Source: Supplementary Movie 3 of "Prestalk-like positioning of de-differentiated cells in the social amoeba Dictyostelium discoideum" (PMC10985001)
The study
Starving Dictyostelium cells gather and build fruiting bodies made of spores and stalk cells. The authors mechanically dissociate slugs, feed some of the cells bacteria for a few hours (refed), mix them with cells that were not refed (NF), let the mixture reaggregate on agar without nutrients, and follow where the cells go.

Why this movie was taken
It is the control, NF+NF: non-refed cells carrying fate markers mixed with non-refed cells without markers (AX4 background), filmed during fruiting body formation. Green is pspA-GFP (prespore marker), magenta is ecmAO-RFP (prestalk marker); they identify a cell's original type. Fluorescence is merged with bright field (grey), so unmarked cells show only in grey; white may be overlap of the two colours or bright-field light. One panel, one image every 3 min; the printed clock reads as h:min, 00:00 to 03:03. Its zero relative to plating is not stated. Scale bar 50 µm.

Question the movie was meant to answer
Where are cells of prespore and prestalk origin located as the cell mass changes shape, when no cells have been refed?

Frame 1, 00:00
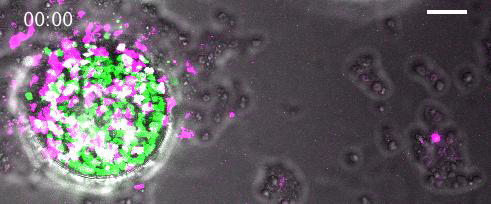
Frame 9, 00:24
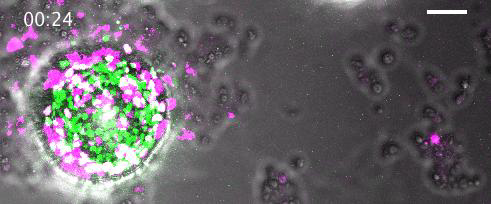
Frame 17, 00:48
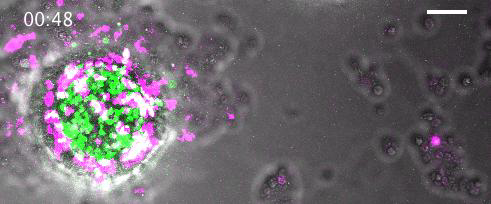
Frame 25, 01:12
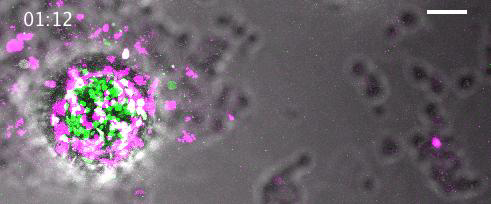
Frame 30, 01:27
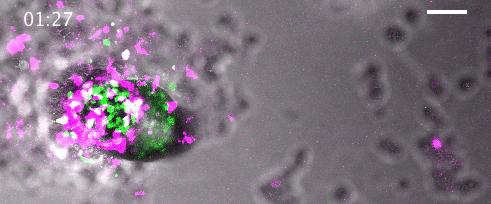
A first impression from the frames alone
Sharp, cell-sized white patches may be cells carrying both fate markers, concentrating at the prespore/prestalk boundary. Seen: many white patches have crisp, cell-like edges and lie in otherwise dark tissue, unlike the diffuse white streak along the finger axis, which looks like focused light. One isolated cell beside the mound stays white and fixed from 00:00 to about 02:12, away from the crowded mass where overlap is likely. From about 01:51 to 02:24 the cell-shaped white patches cluster at the rear of the prespore zone, where it meets prestalk-origin cells. A white patch at the base (about 02:21-02:33) looks mainly ecmAO-RFP by 02:42. Established: stable reporters can persist after a fate change, so a cell that switches can carry both for hours. Inference: some white cells may be double-positive cells, either already mixed in fate in the slug or changing fate after dissociation without refeeding. If so, the marker is not a clean record of original type, and the control has its own background of conversion. The notes treated white only as ambiguous. Overlap in depth, display saturation or bleed-through could also produce it.

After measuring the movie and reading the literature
One stray control cell carries both fate markers
Of nine isolated coloured objects beside the mound in a control movie, one full-sized cell very probably carries both fate markers, while most white patches in the crowd can be explained by green and magenta cells overlapping in a flattened image stack.

First, what could not be tested: raw unsaturated channels, single-marker strains, z-stacks of this movie and singlet-gated cytometry. Without them no white patch is proved to be one cell with two proteins.

The claim combines three things: white cells exist, they gather at the prespore/prestalk boundary, and they mean mixed or changing fate.

The best case is one stranded cell. Of nine isolated objects in frame 39, it is the only cell-sized one strong in both colours; six are mainly magenta, one is green, and one 13-pixel speck has both. It stays cleanly white from frame 19 to 44, about 75 minutes; earlier identity is likely but less certain because it nears the mound. General bleed-through and bright field fit poorly, although two magenta objects show intermediate green. Two stuck cells remain possible.

The crowd is different. This series is a maximum projection. In four mound frames the colours coincide only 13-20% more than chance, with bright field contributing. In Movies 1 and 2 they coincide less than chance; in Movie 4, 10-16% more. The longest white tracks in Movie 1 look like neighbouring cells with changing overlap.

At the rear of the prespore zone the excess is 1.38-1.65 in eight frames, against about 1.0 for shifted controls. But the zone behind gives 1.28-1.87 and the zone ahead 1.13-1.51, and channel correlation is similar in all three. White density does peak at the boundary, where RFP cells enter the green field, but the white share of RFP does not. Location is seen; a special boundary class is not supported.

The base patch is not shown to convert. Green area there falls more than red, which would fit the first reader; yet green at the spot rises and falls, and the fading isolated cell loses its green first too. Clipping with dimming or focus change explains this; no cell was seen to switch.

The source paper has the main hint. Fig. S5A shows a populated GFP+RFP+ quadrant at time zero, before refeeding. The text does not mention it, and the flow classes omit it. Doublets or spillover may inflate it. Fig. S3A single slices also show white patches. Reporters persist more than 4-5 h, so both colours need not mean a current switch.

Nearest other paper: co-transformed reporters in low-density culture, under 1% with two markers, which argues against a large class.

Verdict: one probable double-positive cell, a probable minority already plotted in the paper, and no support for conversion or boundary specificity. Nothing here overturns the refed versus non-refed contrast.

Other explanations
Projection overlap: favoured for most mound patches and for where boundary white lies. It does not obviously give the local 1.4-1.65 excess; unlikely for the isolated cell.
Bright field: enters all channels and feeds every zero-shift peak. Bare field reaches 127 and scattered unmarked cells 174, but stalk refracts to 250, so it can make white in the finger. It may explain much of the excess because that excess occurs in all zones. Isolated cell: about 10%, since it later shows more RFP than GFP excess.
Bleed-through: saturated single-colour cells coexist, so not general; two magenta objects have intermediate green. About 10% for the isolated cell.
Two stuck cells: about 10-15% for the isolated cell.
Active conversion at the boundary: about 10%; no specificity and no cell followed from one colour to the other.
Flow doublets or spillover: about 30%; the group is high in both dyes, and the main prespore cloud is tilted towards RFP.

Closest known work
PMC10985001 (source, opened): Fig. S5A plots double-positive events without comment or position. PMC6251973 (opened), nearest other paper: AX3 cells co-transformed with pspA-GFP and ecmAO-RFP, among other pairs; less than 1% co-expressed two markers. Same reporters, but low-density culture at 10 nM DIF-1, no slug or dissociation; this speaks against a large double-positive class. PMC3253789 (opened): normal pspA:lacZ gives scattered stained cells in the prestalk region; no double labelling in the passages read. PMC2845816 and PMC2726288: abstracts only. Left as new: only the image of a stray double-coloured cell and overlap values in the control; no new biology is established.

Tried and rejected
Movie 1 tracking of white blobs: 371 tracks, median 5 frames, 99th percentile 42 frames of 12 s; of the six longest shown, all look like neighbouring or changing green and magenta shapes, so 0 stable double-positive cells claimed. Green contrast per RFP component at the boundary: mixed, from strongly positive (241 inside, 95 around) to negative (144 inside, 201 around), with green often saturated. High-pass correlation positive in every zone, so it cannot separate co-expression from shared bright field. A fixed crop round the isolated cell took in neighbours and was replaced by local background. First base-patch coordinates missed the spot, replaced in a check. Movie 5 has no usable colour.

